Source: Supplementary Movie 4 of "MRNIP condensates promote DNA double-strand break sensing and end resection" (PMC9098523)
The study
MRNIP is a partner of the MRE11/RAD50/NBS1 (MRN) complex, which detects DNA double-strand breaks. The authors ask how MRNIP is physically organised, in cells and as a purified protein, and whether this matters for DNA repair.

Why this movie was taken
It is part of the test-tube description of the protein. There are no cells in the view. Recombinant human MRNIP fused to GFP, made in E. coli and purified, was diluted to 10 µM in buffer with 20 mM Tris-HCl (pH 7.4) and 150 mM NaCl, and the solution was watched with a confocal microscope. Green is GFP, so it shows where MRNIP-GFP is; brighter means more signal. It is one panel, with no DNA or other protein stated to be added. The printed clock runs from 0 to 87 sec. No scale bar is visible, and the height of the imaged plane relative to the glass is not stated.

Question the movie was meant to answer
How is purified MRNIP-GFP distributed in this solution, and does its distribution or appearance change over about a minute and a half?

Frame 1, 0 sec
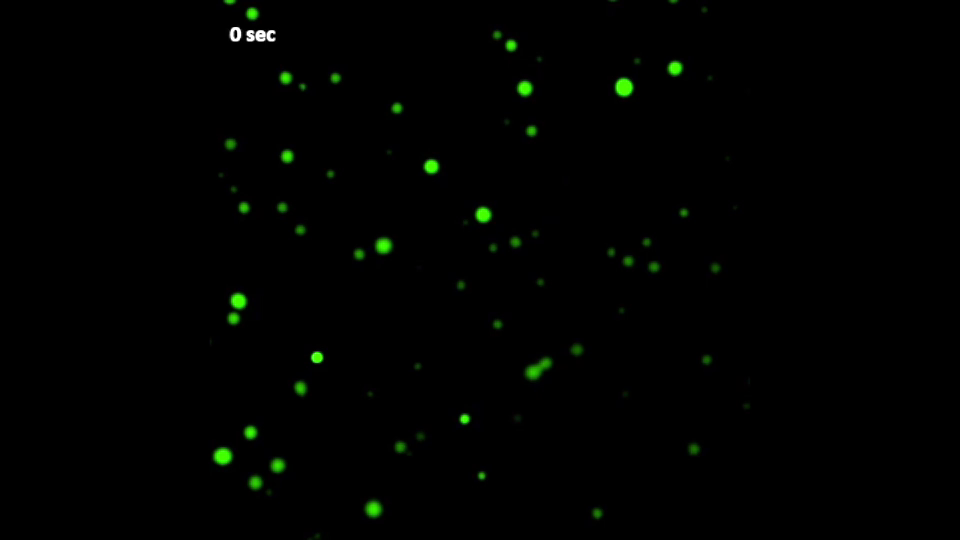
Purified MRNIP-GFP is already unevenly distributed at the first time point: much of the visible protein sits in dozens of separate, mostly round bodies, with little detectable signal between them. The dilute protein is probably not absent, only too dim to display at this contrast.

In cells, MRNIP works with MRE11/RAD50/NBS1, which senses double-strand breaks. Here the fusion protein is alone in near-physiological salt, with no DNA, MRN or crowding agent stated, so any assembly most likely comes from MRNIP's self-association. Proteins with flexible, disordered regions often make many weak, short-lived contacts and, above a saturation concentration, split into a dense and a dilute phase. Rounded outlines fit such droplets, because surface tension minimises their area, whereas rigid aggregates tend to be irregular. Shape alone does not prove fluidity, and without a GFP-only control a contribution from the tag remains possible.

The bodies range widely in size, as expected if they nucleate and grow independently or have already merged. Dim, soft-edged ones probably lie outside the focal plane, so brightness is not a simple measure of protein density. One pair appears joined, but could be touching, fusing or overlapping in depth. The next 87 seconds can test whether bodies move, meet, and relax into single spheres.

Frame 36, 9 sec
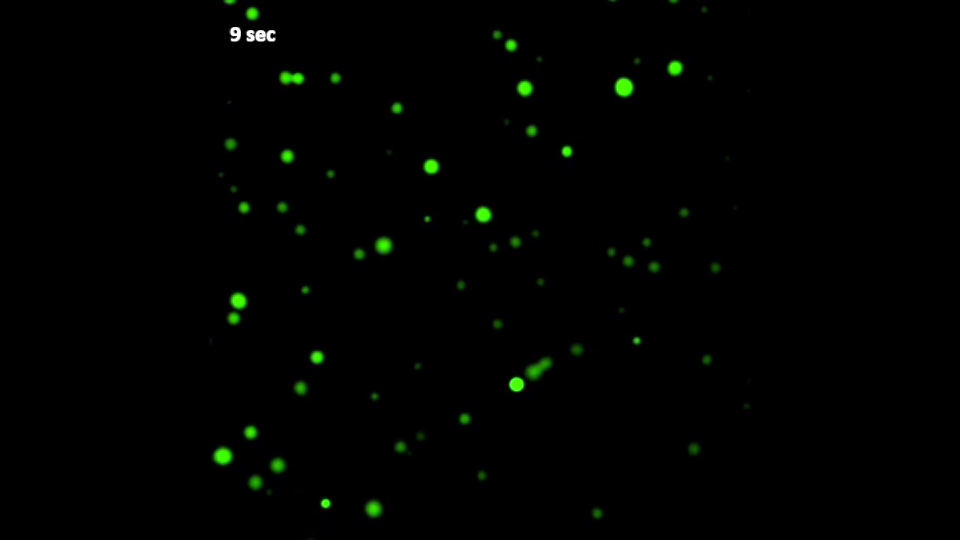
New MRNIP-GFP bodies are arriving from the surrounding solution. Most of the original bodies hold their positions, while several others fade in, drift a short way, brighten within seconds and, in some cases, stop. The large one beside the joined pair does this by about 6 sec. Growth in place would not explain the sideways travel, so these are probably preformed, protein-dense bodies sinking through the focal plane. Their similarly directed drift suggests a weak flow, and the static bodies are probably held on the glass.

Several sharp, bright bodies become softer, and some dimmer, after stopping. This fits settling slightly below focus, perhaps with some spreading on the glass; bleaching alone would not explain why several other settled bodies lose little or no signal over the same nine seconds.

One arrival came to rest against a stationary body, and by 9 sec a narrow signal bridge links them. This could be early coalescence or optical overlap. The older joined pair has not rounded up, so contact has not yet demonstrated liquid-like fusion; viscosity or surface pinning could delay it.

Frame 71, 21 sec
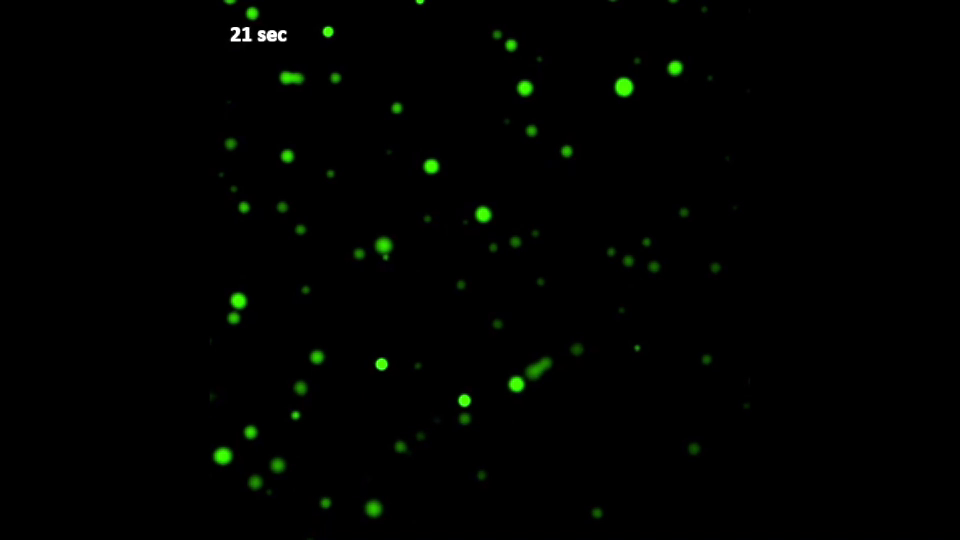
MRNIP-GFP bodies that touched earlier now look more like one continuous protein-rich mass. The recent pair, linked only by a narrow bridge at 9 sec, has filled its waist to form a short rod, and the older joined pair has smoothed too. A widening neck suggests liquid-like coalescence, which hard aggregates would not readily show. The recent rod has shortened by only about 6% since 9 sec and the older one not measurably, so viscosity or attachment to the glass probably resists surface tension. Loss of focus could exaggerate the filling.

Delivery from solution continues. One body drifts, brightens and seems to enlarge before stopping by 18 sec; this probably reflects its wider middle entering the focal plane rather than MRNIP being added. Another lands beside a dim neighbour by 16 sec but stays separate, so proximity alone is not enough for fusion. Some small bodies drift through and vanish, so capture is not universal. Isolated stationary bodies do not visibly grow, giving no sign of rapid uptake of dilute protein.

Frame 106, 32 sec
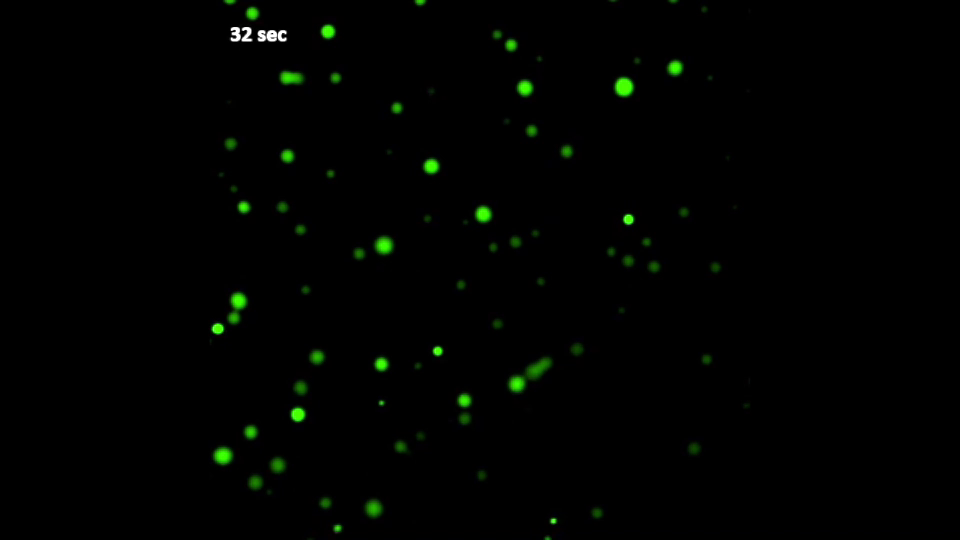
MRNIP-GFP bodies are now merging in a way that strongly suggests liquid behaviour. A small body reaches a large stationary one at about 21 sec, appears as a bright spot inside its edge at 22 sec, and is no longer distinct by 26 sec, leaving one brighter, round body. A second drifting body touches a smaller stationary one around 26 sec, and that pair changes from lopsided to round by 32 sec. In both, the added bright protein shifts from the rim to the centre of its host, as mixing and rounding under surface tension would give. One body lying on another could look similar at first, but would have no clear reason to end up concentric.

Rounding is uneven. The rod formed by 21 sec shortens only about 5% more, and the older rod not at all, probably because the glass pins them, whereas a small, mobile arrival distorts its host little.

Necks also begin between bodies that are not moving. The gap between two neighbours present from the start fills from about a sixth to over a third of the dimmer partner's brightness, and the gap between the older rod and the large body beside it does likewise. Spreading on the glass could bring their edges together; blur could add to it.

Delivery continues: several bodies drift in and some settle, but at least one brightens and disappears without being captured.

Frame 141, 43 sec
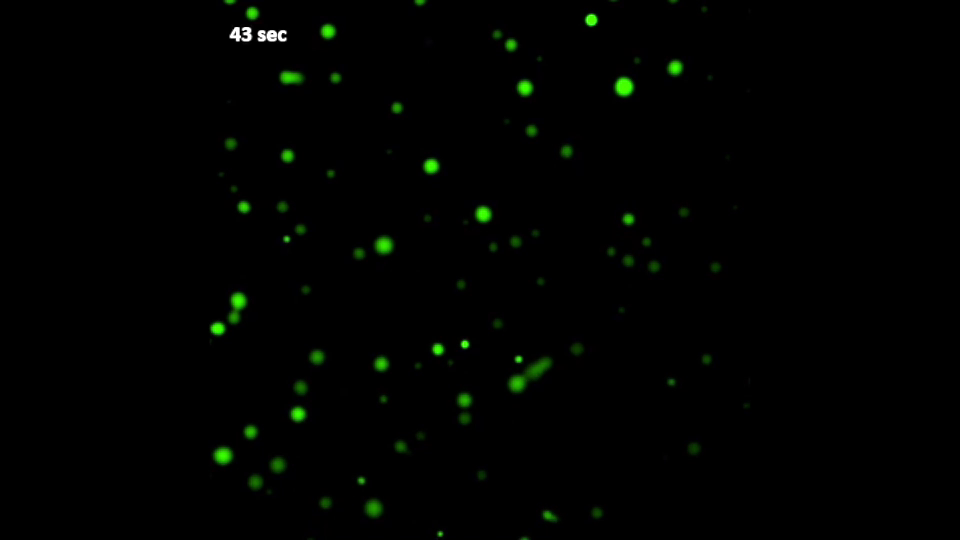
Two processes now reshape MRNIP-GFP: preformed bodies keep arriving, and some settled neighbours slowly join without moving. A large body fades in from about 35 sec, shifts briefly and is stationary by 39 sec. Recent arrivals lose their sharp edges or dim while staying put, as expected if they settle just below focus or flatten on the glass. Between two original neighbours, and between the older rod and the large body beside it, the gap keeps filling, to more than half the dimmer partner's brightness. The gap signal rises while both partners dim, so loss of signal does not explain it; spreading droplets that touch probably does, though blur may contribute.

Contact does not lead at once to rounding. Two small bodies come together by 35 sec, remain distinguishable, and share a tapered, lopsided outline by 43 sec. This may be slow coalescence delayed by attachment to the glass. The older rods remain elongated, supporting restrained relaxation.

One small drifting body almost vanishes at about 40 sec, then is bright again by 41 to 43 sec, having passed a large neighbour without joining it. Simple sinking would not explain this return; thermal motion or flow probably also carries small bodies up and down, so fading need not mean dissolution.

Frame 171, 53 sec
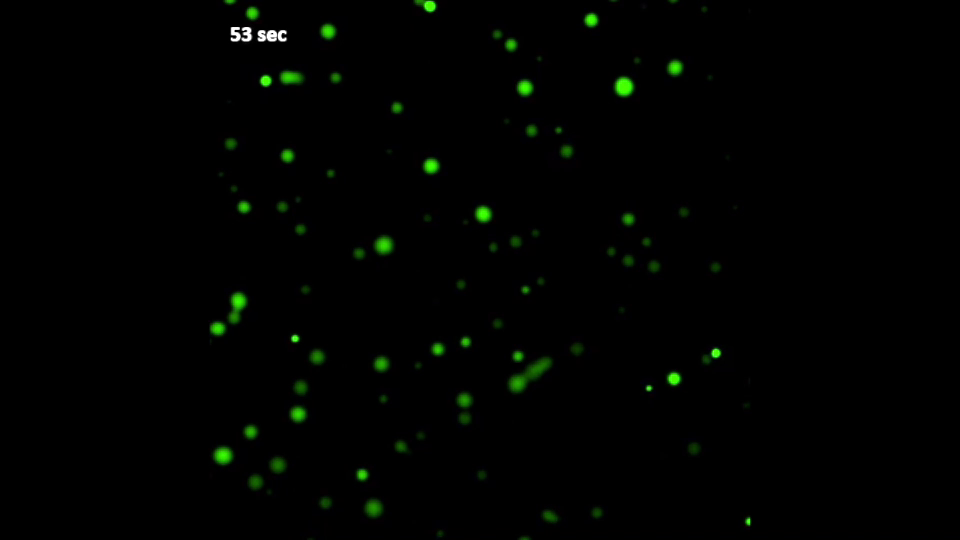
Settling still supplies MRNIP-GFP to the imaged plane while slow joining reorganises what has already landed. At least six bodies arrive or become sharp in these ten seconds. A large one goes from a dim spot at 43 sec to full brightness at about 44 sec, then stays put. A smaller arrival appears by 46 sec, peaks around 47 to 49 sec and has softened and dimmed by 53 sec without moving far. Larger dense droplets should sink faster, and their centres rest higher above the glass, so size probably explains much of this difference; growth from dilute protein would hardly be so abrupt.

The lopsided pair has become a smoother, more even oval, which supports slow coalescence, although its dimming means defocus may contribute. The shorter of the older rods loses another 3% of its length, so it is relaxing, but very slowly.

Two sets of stationary neighbours are now bridged: the original pair, and the older rod with the large body that landed beside it at 6 sec. Their gaps have reached about three quarters of the dimmer partner's brightness, although no centre has moved appreciably. A body that settled near the original pair stays separate, and so does a small one beside the rod, so joining probably needs edges close enough to meet as droplets spread.

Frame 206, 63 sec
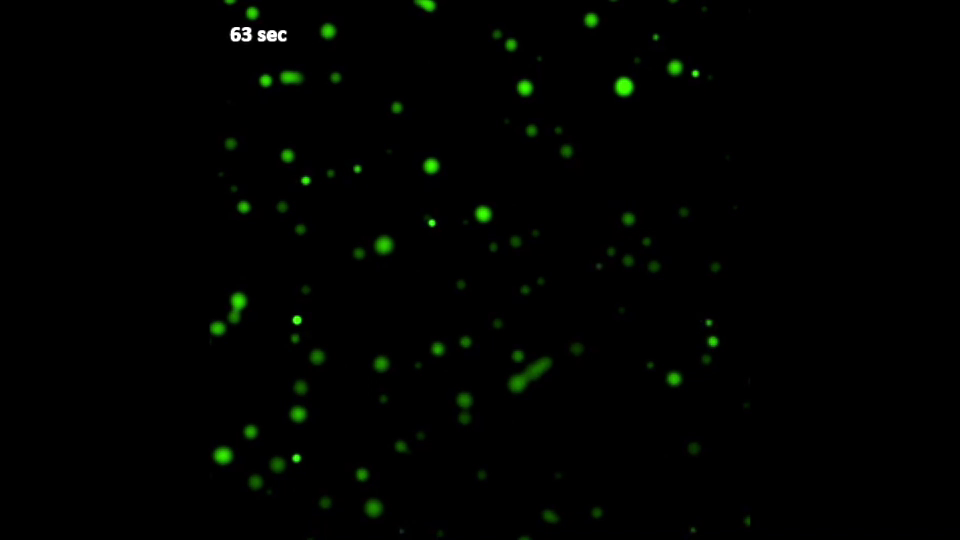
Small MRNIP-GFP bodies dominate the supply in these ten seconds: about eight newcomers appear or sharpen, none near the size of the largest settled ones. Big droplets should sink fastest and land first, but small bodies also arrived in earlier intervals, so this is only weak support for size-sorted settling. The mobile bodies share one drift direction while settled ones stay fixed, so a weak flow probably carries them until the glass captures them.

Contact has two outcomes. At the edge of the field, a bright body and its dim neighbour gain one continuous outline by about 56 sec, but remain elongated at 63 sec, so joining is faster than rounding, as in the earlier rods. Elsewhere, a small body overlaps a settled one at 58 sec, yet two separate bodies are visible from 59 sec, the mobile one dimming and then brightening as it drifts away. It probably passed above its neighbour without touching it, although brief contact without fusion is possible.

The bridged neighbours continue to merge in place: the original pair's gap is now nearly as bright as its dimmer partner. A third pair, side by side but separate since 16 sec, also begins to bridge, its gap rising from about a fifth to a third of the dimmer body. The older rods shorten little.

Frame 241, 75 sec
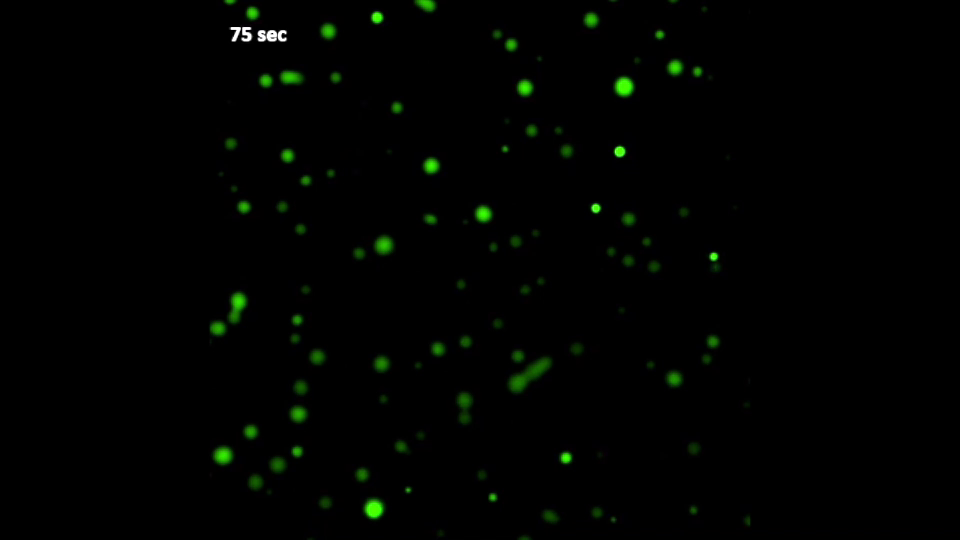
MRNIP-GFP bodies continue to meet, and a new pair joins quickly. A small arrival lies beside a dim settled neighbour until about 65 sec, shares one lopsided outline with it by 67 to 68 sec, and is part of a smooth oval at 75 sec. This supports liquid-like coalescence in which the neck fills within seconds, while complete rounding is slower, probably because the glass holds both ends.

A large settled body gains a bright spot at its edge by 69 to 70 sec; the spot widens and moves inward, and by 75 sec the body is bright throughout, round and somewhat wider. The spot widens as arriving bodies do, so a large droplet is probably landing on it. Stacking could look similar at first, but one concentric outline favours fusion.

The pair that began bridging by 63 sec goes further, its gap rising from a third to 60% of the dimmer body although neither centre moves. Its neck develops about a minute after the bodies became neighbours, so slow spreading on the glass probably brought them into contact.

Another small body brightens and dims as it drifts past a settled one without being captured. Several medium-sized bodies still land, so any size-sorting is only partial. The shorter old rod continues its slow shortening; the longer one does not shorten.

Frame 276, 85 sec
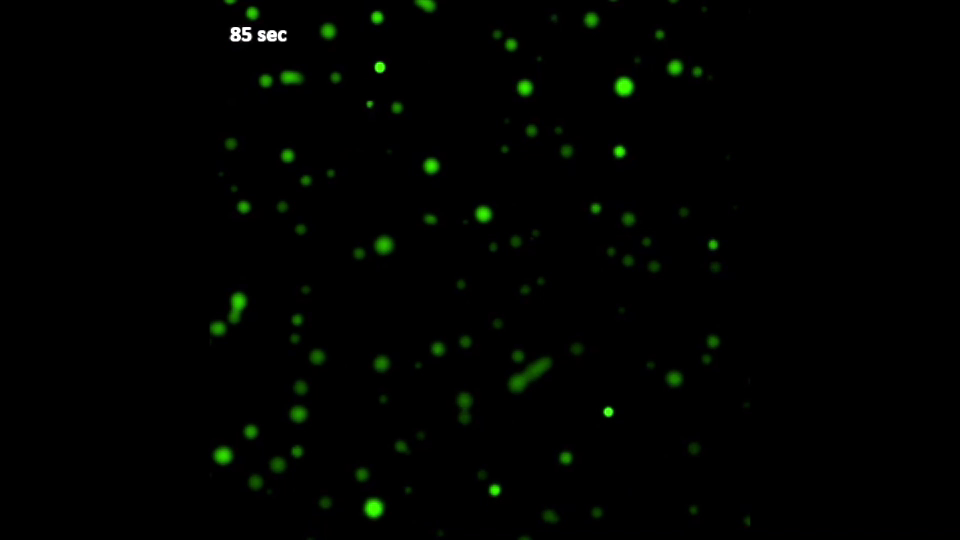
MRNIP-GFP bodies are still settling and being captured, but none of the newcomers clearly fuses in these ten seconds. One small newcomer shows the whole sequence: it is first faintly detectable at about 77 sec, drifts while sharpening until about 82 sec, then stops as a bright sphere. Another brightens and halts by 78 sec, and its edge is already softening at 85 sec. Two small bodies that landed around 75 to 78 sec lose a third or more of their signal in place, while a larger recent arrival loses much less, which fits small droplets ending up below focus.

Capture remains selective. A bright body almost touching a dim settled neighbour at 75 sec moves away by 78 sec and then stops alone, and several tiny bodies pass through and fade.

The recent oval has not become rounder and the rods have hardly shortened, so shape relaxation is slow or restrained by the glass. The settled pair that bridged last closes its gap only slightly further, while the original pair's gap is now as bright as its dimmer partner, making it one tapered body. Isolated droplets show no clear growth. The protein therefore seems already demixed, with changes here mostly from sedimentation and slow joining; photobleaching recovery would test internal fluidity.

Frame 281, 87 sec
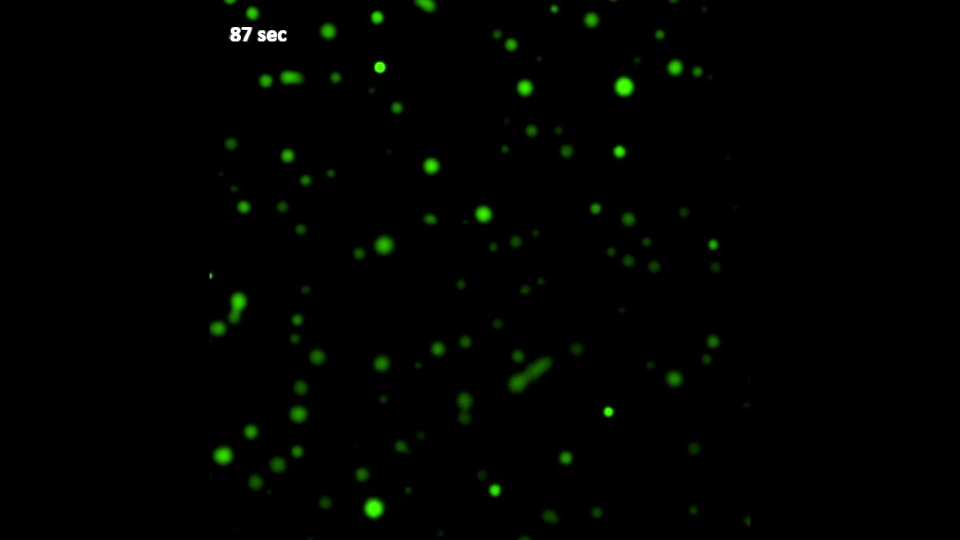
Only a few MRNIP-GFP bodies are still on the move in these last two seconds. Two small ones drift the same way at similar speed, yet one, near the bright settled sphere, fades within about a second while the other sharpens and brightens. Opposite changes in bodies sharing one drift are best explained by a weak flow carrying them while each moves up or down through focus; bleaching or a general dissolution should not brighten one and dim the other. A third enters at the edge of the field. None is seen to be captured or to fuse.

Settled bodies, the rods and the recent oval keep their shape, though two seconds is too short to test slow rounding. Over the whole movie, purified MRNIP is in dense, mostly round bodies from the start. Their occasional joining favours liquid-like condensates formed without added DNA or MRN, while the persistent rods suggest viscous or surface-pinned material. Most other change probably reflects settling, not new condensation.

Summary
MRNIP-GFP is already in separate, mostly round, protein-rich bodies at 0 sec, with no DNA or partner protein stated. Weak contacts between MRNIP molecules probably hold this dense phase together, while surface tension rounds it. Over 87 seconds the distinguishable bodies in the plane rise from about 72 to 112, chiefly because preformed ones drift in along one direction, sharpen and stop. The movie's own caption describes droplets floating and settling onto the coverslip, which fits. Landed bodies soften and dim, fastest just after landing; spreading, loss of focus and, over longer times, bleaching could all contribute.

Neighbours join in two ways. Some arrivals merge with what they touch: a pair fills its waist between 9 and 21 sec, small bodies are absorbed by settled ones at 21 to 26 and 26 to 32 sec, another pair forms an oval between 65 and 75 sec, and a large body is probably absorbed at 69 to 75 sec. Settled neighbours also bridge slowly in place: two sets, distinct at 21 sec, are bridged by 53 sec and a third by 75 sec. Unequal mergers become round within seconds, whereas rods relax slowly or not at all, probably restrained by viscosity and the glass.

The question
The movie answers this partly. It clearly shows that the visible MRNIP-GFP is concentrated in discrete bodies rather than spread evenly, from 0 sec to 87 sec. The distribution also changes: more bodies occupy the plane at 53 and 87 sec than at 0 sec, and some neighbours join (9 and 21 sec for the rod; 21, 53 and 75 sec for bridged pairs). These joins favour liquid-like condensates. Overlap in depth and blur could mimic some, but absorbed protein moves to the centre of its host, and two of the three bridges become brighter than overlap of the neighbours' blurred edges predicts. The paper's companion recording of the same solution (Supplementary Movie 5) shows three droplets joining within about 6 sec and smoothing into one blunt body that is still not quite round at 32 sec. Neither movie shows how the bodies first form, how much protein stays dilute, whether GFP contributes, or whether this matters for repair.

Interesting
Settled neighbours become bridged while their centres barely move. Droplets may wet the glass and spread until they touch; other protein condensates, with very low surface tension, wet and spread on microscope slides (PMC10586374). I am moderately confident: the gap brightens while both partners dim, and a slightly more distant neighbour stays separate, but defocus also broadens outlines, and the bridge to the long rod is the least certain. Z-stacks and passivated glass would test it.

Joining is much faster than rounding. The rod formed by 21 sec keeps shortening, losing about a fifth of its 9 sec length by 87 sec, yet is still elongated, while the older rod fills its waist without shortening. This could mean viscous or ageing material, or pinned ends; pinning is known to slow fusion measured on slides (PMC10586374). I am confident of the slowness but not the cause. Optical-trap fusion of suspended droplets, with photobleaching recovery at different ages, would separate these.

Many small settled bodies persist beside large ones without obvious shrinkage or dissolution. Exchange through the dilute phase may be too slow to feed large droplets at the expense of small ones, or 87 seconds may be too short. Confidence is low to moderate. Hour-long volume imaging and mixing two differently labelled MRNIP pools would test exchange.

